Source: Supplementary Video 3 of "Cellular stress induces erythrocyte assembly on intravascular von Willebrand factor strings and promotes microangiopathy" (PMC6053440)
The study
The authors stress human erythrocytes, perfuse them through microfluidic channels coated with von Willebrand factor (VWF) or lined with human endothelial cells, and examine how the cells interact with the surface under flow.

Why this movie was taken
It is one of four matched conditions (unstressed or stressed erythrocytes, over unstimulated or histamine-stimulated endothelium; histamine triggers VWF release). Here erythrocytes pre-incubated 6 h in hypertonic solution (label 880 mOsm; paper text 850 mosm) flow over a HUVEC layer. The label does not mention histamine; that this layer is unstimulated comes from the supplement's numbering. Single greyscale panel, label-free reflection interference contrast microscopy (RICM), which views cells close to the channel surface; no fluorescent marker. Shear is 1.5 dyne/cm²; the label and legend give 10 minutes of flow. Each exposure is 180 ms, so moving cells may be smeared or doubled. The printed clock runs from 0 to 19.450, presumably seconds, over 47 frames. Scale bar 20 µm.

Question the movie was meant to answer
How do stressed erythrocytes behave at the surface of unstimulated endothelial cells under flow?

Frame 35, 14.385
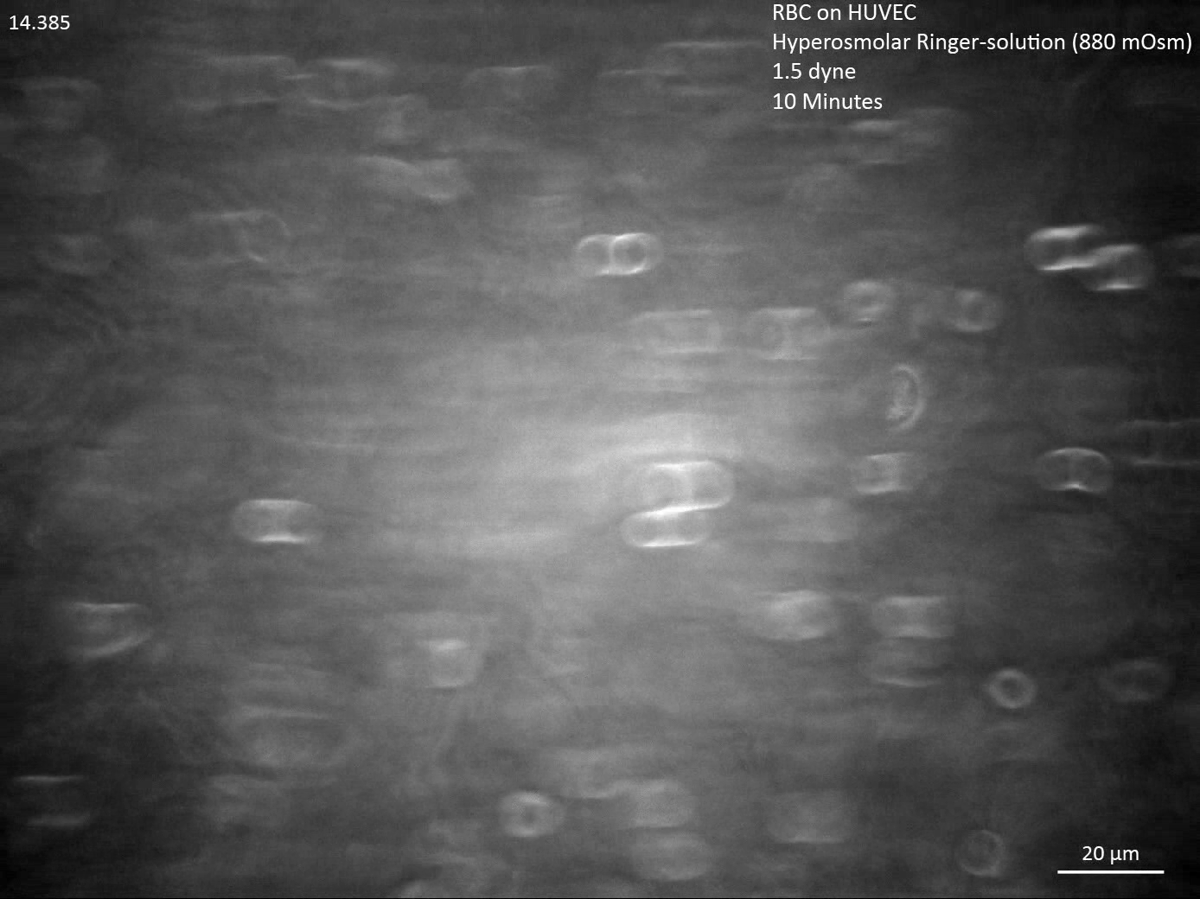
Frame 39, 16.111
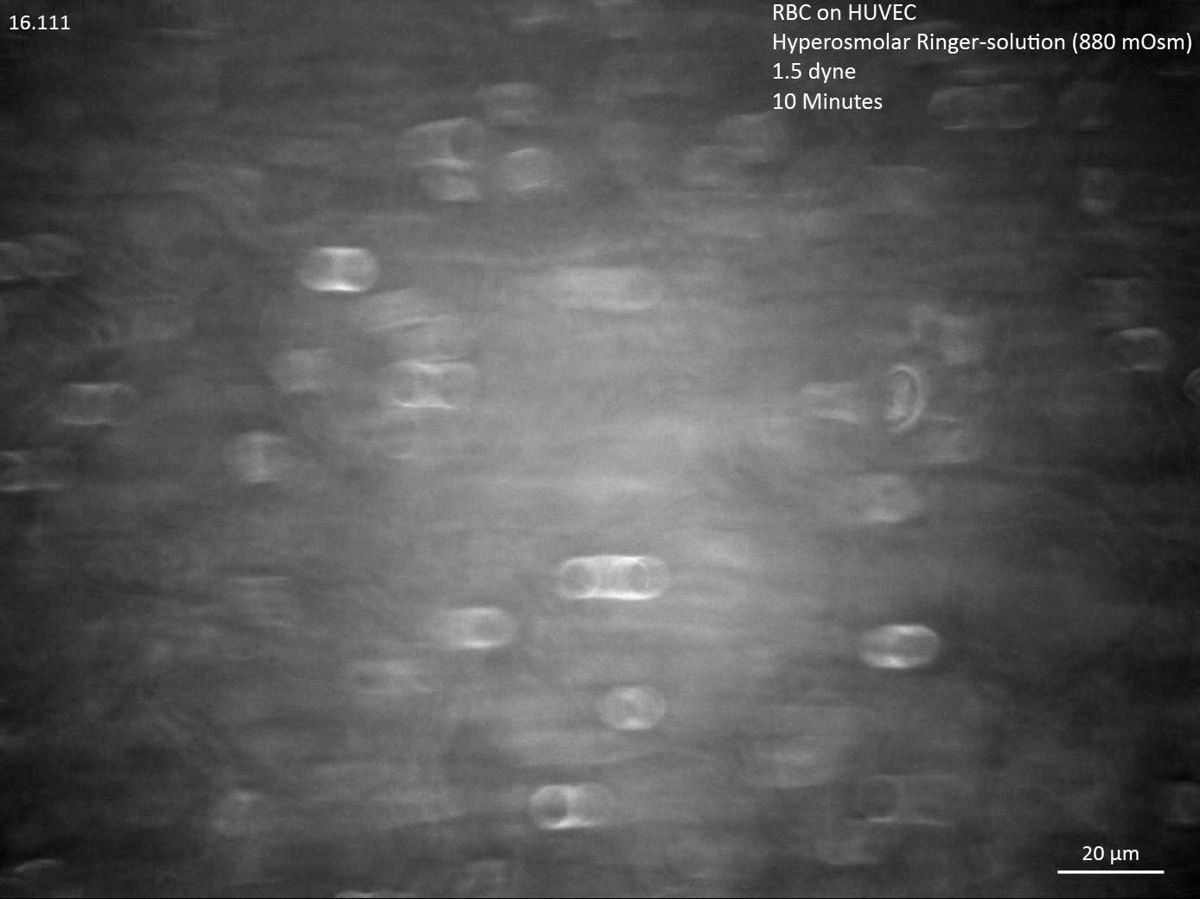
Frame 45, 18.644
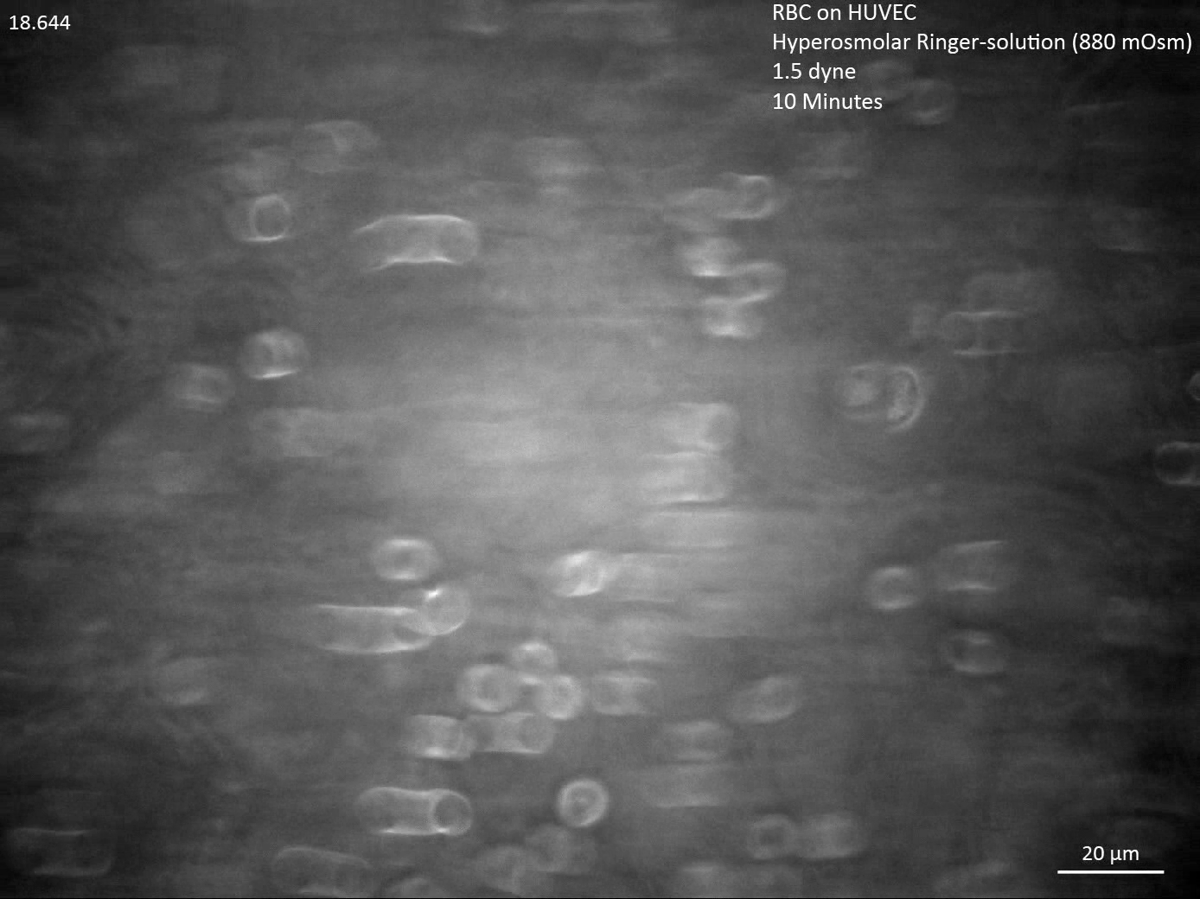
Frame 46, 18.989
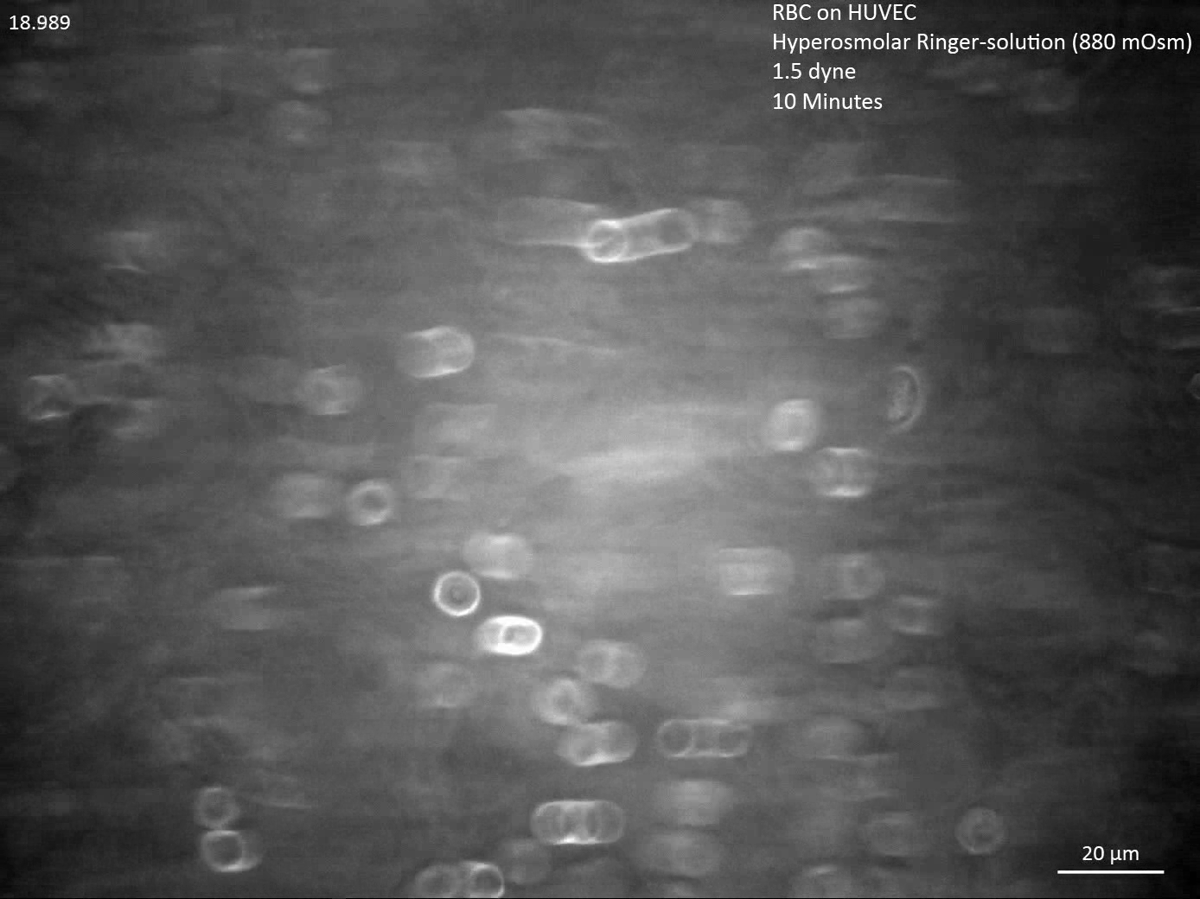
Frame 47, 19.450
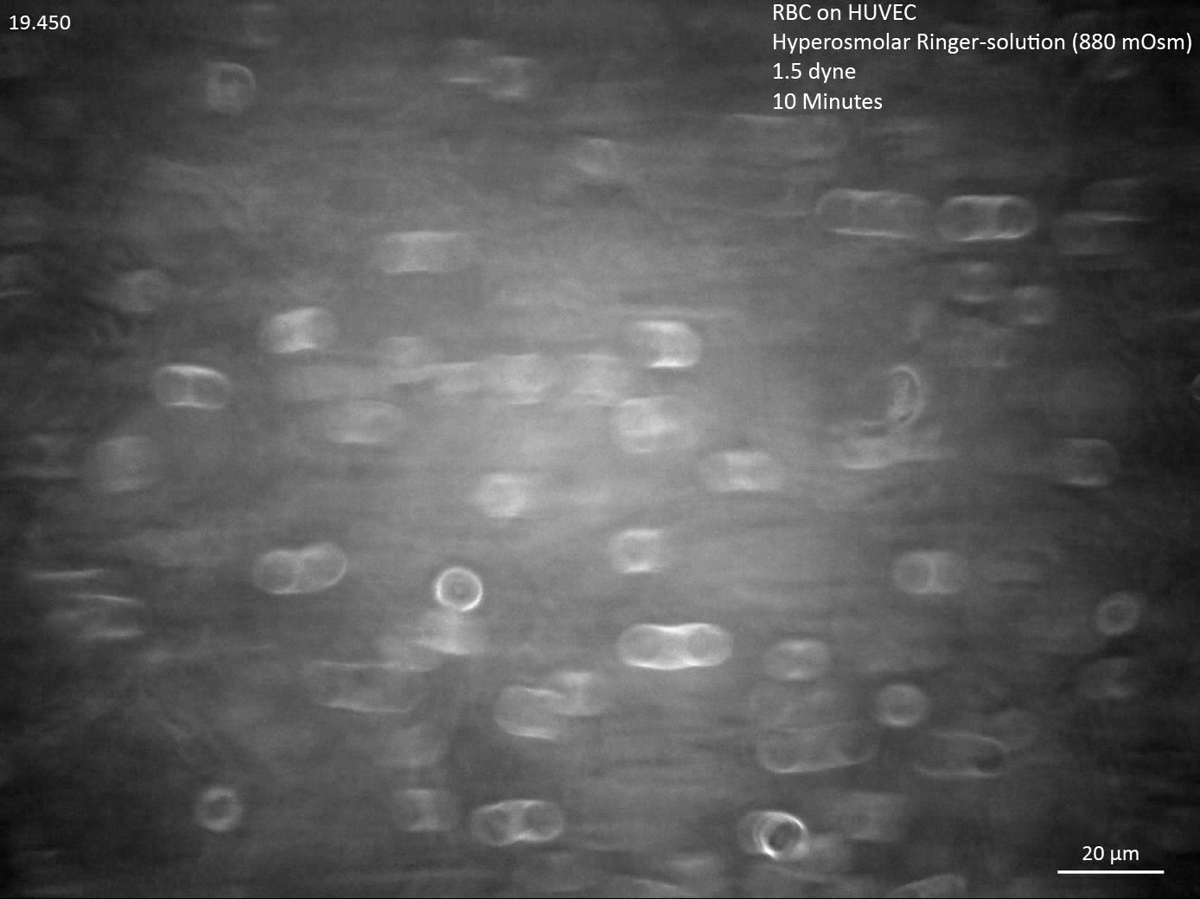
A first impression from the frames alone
One stressed erythrocyte appears arrested without histamine while neighbours flow past. Frames: a crisp ring with the same size, brightness and central spot stays within about 1 µm over 0.46 s, while a very bright neighbour moves about 31 µm and other cells remain smeared. A flow stop is therefore unlikely. Established knowledge: hyperosmotic stress can expose phosphatidylserine, which can bind endothelial CXCL16. Inference: the erythrocyte change, with basal ligand or local relief, may occasionally be enough to resist 1.5 dyne/cm². The movie ends before firmness can be judged.

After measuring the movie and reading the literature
One red cell pauses on resting vessel cells
In the last two pictures of the movie one ring, most likely a single stressed red blood cell, stays within about 1 µm on vessel-lining cells not given histamine while others keep moving; this is one pause of unknown length and cause, and sparse sticking of damaged red cells to untreated vessel cells is already published.

First, what could not be tested: no file shows how long this cell stayed, whether unstressed cells stop equally often, or which molecule, if any, held it.

Red blood cells stressed by concentrated salt solution can expose phosphatidylserine and become sticky. This movie shows such cells over endothelium whose label mentions no histamine. The first reader noticed one cell that seems to stop in the last two frames.

The pixels support that as a two-frame event. The ring keeps its 20-px radius, brightness (203, then 195) and central spot, and its centre moves about 0.85 µm in 0.46 s, mainly sideways. The flow had not stopped: the field changes more between these frames than any others and overall smear is ordinary. The fixed crescent shows no stage drift.

How unusual is it? One of 30 crisp rings is still there in the next frame, against 78 of 182 in the histamine movie, so the test does find held cells. Shuffled frames give such a pair in about 5% of trials, or 15% at a looser distance, and the template was taken from this very cell. With a looser score, 2 of 170 rings recur, and chance pairs appear in half the shuffles. Two different cells remain possible; one paused cell is more likely, about 75%.

What held it is unknown. The unstressed movies show almost no moving cells at the focal plane, so they are no fair control. Rings recur at some places more than a simple jitter null predicts, which would fit sticky spots, surface relief or flow lanes. In the heparin panel of Video 6 a few stressed cells still stay put, but the longest runs come from only two places and that endothelium carries VWF, so this says little about mechanism.

The source paper says no adhesion was detected on non-stimulated endothelium, yet its Fig. 1E shows a few unstimulated fields above zero, and it describes Movies 1-4 together as showing transient or firm adhesion. One short stop is a mild exception to a sentence, not a contradiction of the data.

Stronger results are in print. Calcium-loaded human erythrocytes bind untreated endothelial cells at low levels and at random, and osmotically shocked mouse erythrocytes adhere to HUVEC through phosphatidylserine and CXCL16. The pause is probably real, its cause is untested, and it adds little. A side finding: the histamine labels of Videos 1 and 2 are opposite to the legend.

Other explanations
1. Two different cells at one place (about 15-20%). For: shuffles as above; the site also gave lower-scoring rings within 35 px in other frames, e.g. 26 and 40. Against: near-identical radius, brightness and spot.
2. Slowing by surface relief or flow lanes, no bond (about 30% given a pause). For: rings recur at places more than a 40-px jitter null allows (8 frames against mean 4.2, 0 of 300). Against: the cells checked at one such place were usually gone next frame. Not separable from adhesion here.
3. Basal VWF string: open. A few unstimulated fields in Fig. 1E lie above zero; no VWF label in the movie.
4. Flow stop, drift or duplicated frame: rejected.
5. Compression holding an old block (<5%): the ring shifts, its bright arc changes and the surroundings change, although printed labels show compression faults in other frames.

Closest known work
Nearest: PMC5332109 (opened, passages). Human calcium-loaded, phosphatidylserine-exposing erythrocytes adhered to non-treated endothelial cells, 'at low levels in a random fashion', at 0.72 dyne/cm²; histamine gave abundant VWF-dependent adhesion. Same: injured human red cells, resting endothelium, sparse binding under flow. Differs: ionomycin rather than hyperosmotic stress, lower shear, counts rather than a sub-second pause.
PMC3577872 (opened, passages): mouse erythrocytes after hyperosmotic shock adhered more to HUVEC (no stimulation described in the passages read) at 1200/s; annexin V and anti-CXCL16 reduced it. Same: osmotic trigger, HUVEC, flow. Differs: mouse cells, sucrose 2 h, counts of adherent cells.
PMC6053440 (source, opened): see above.
Borst 2012 (CXCL16/SR-PSOX): seen only as a citation, not opened.
Left as new: only that a pause can last about 0.5 s with human 850 mOsm-stressed cells at 1.5 dyne/cm², from one event.

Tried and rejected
Global slowdown at the end: rejected on the smear index, though more rings are counted in the last three frames (20-21 against 7-19). Other strong pairs (frames 2-3 and 29-30) are different or moving cells. Place near (980,840-880): different-looking rings in frames 12, 30, 34, 44 and 46, usually gone in the next frame; frames 34-35 differ in look. Clustering of rings at places beats only a simple jitter null, so relief, flow lanes or optics stay possible. The fixed crescent near (905,430) is present throughout but about 12 µm tall, so I do not call it an erythrocyte. Heparin panel as a VWF-free control: weak, since it is VWF-bearing endothelium, block may be incomplete, run counts depend on template radius and the longest runs come from 2 places. First detector run returned nothing; redone at half resolution.

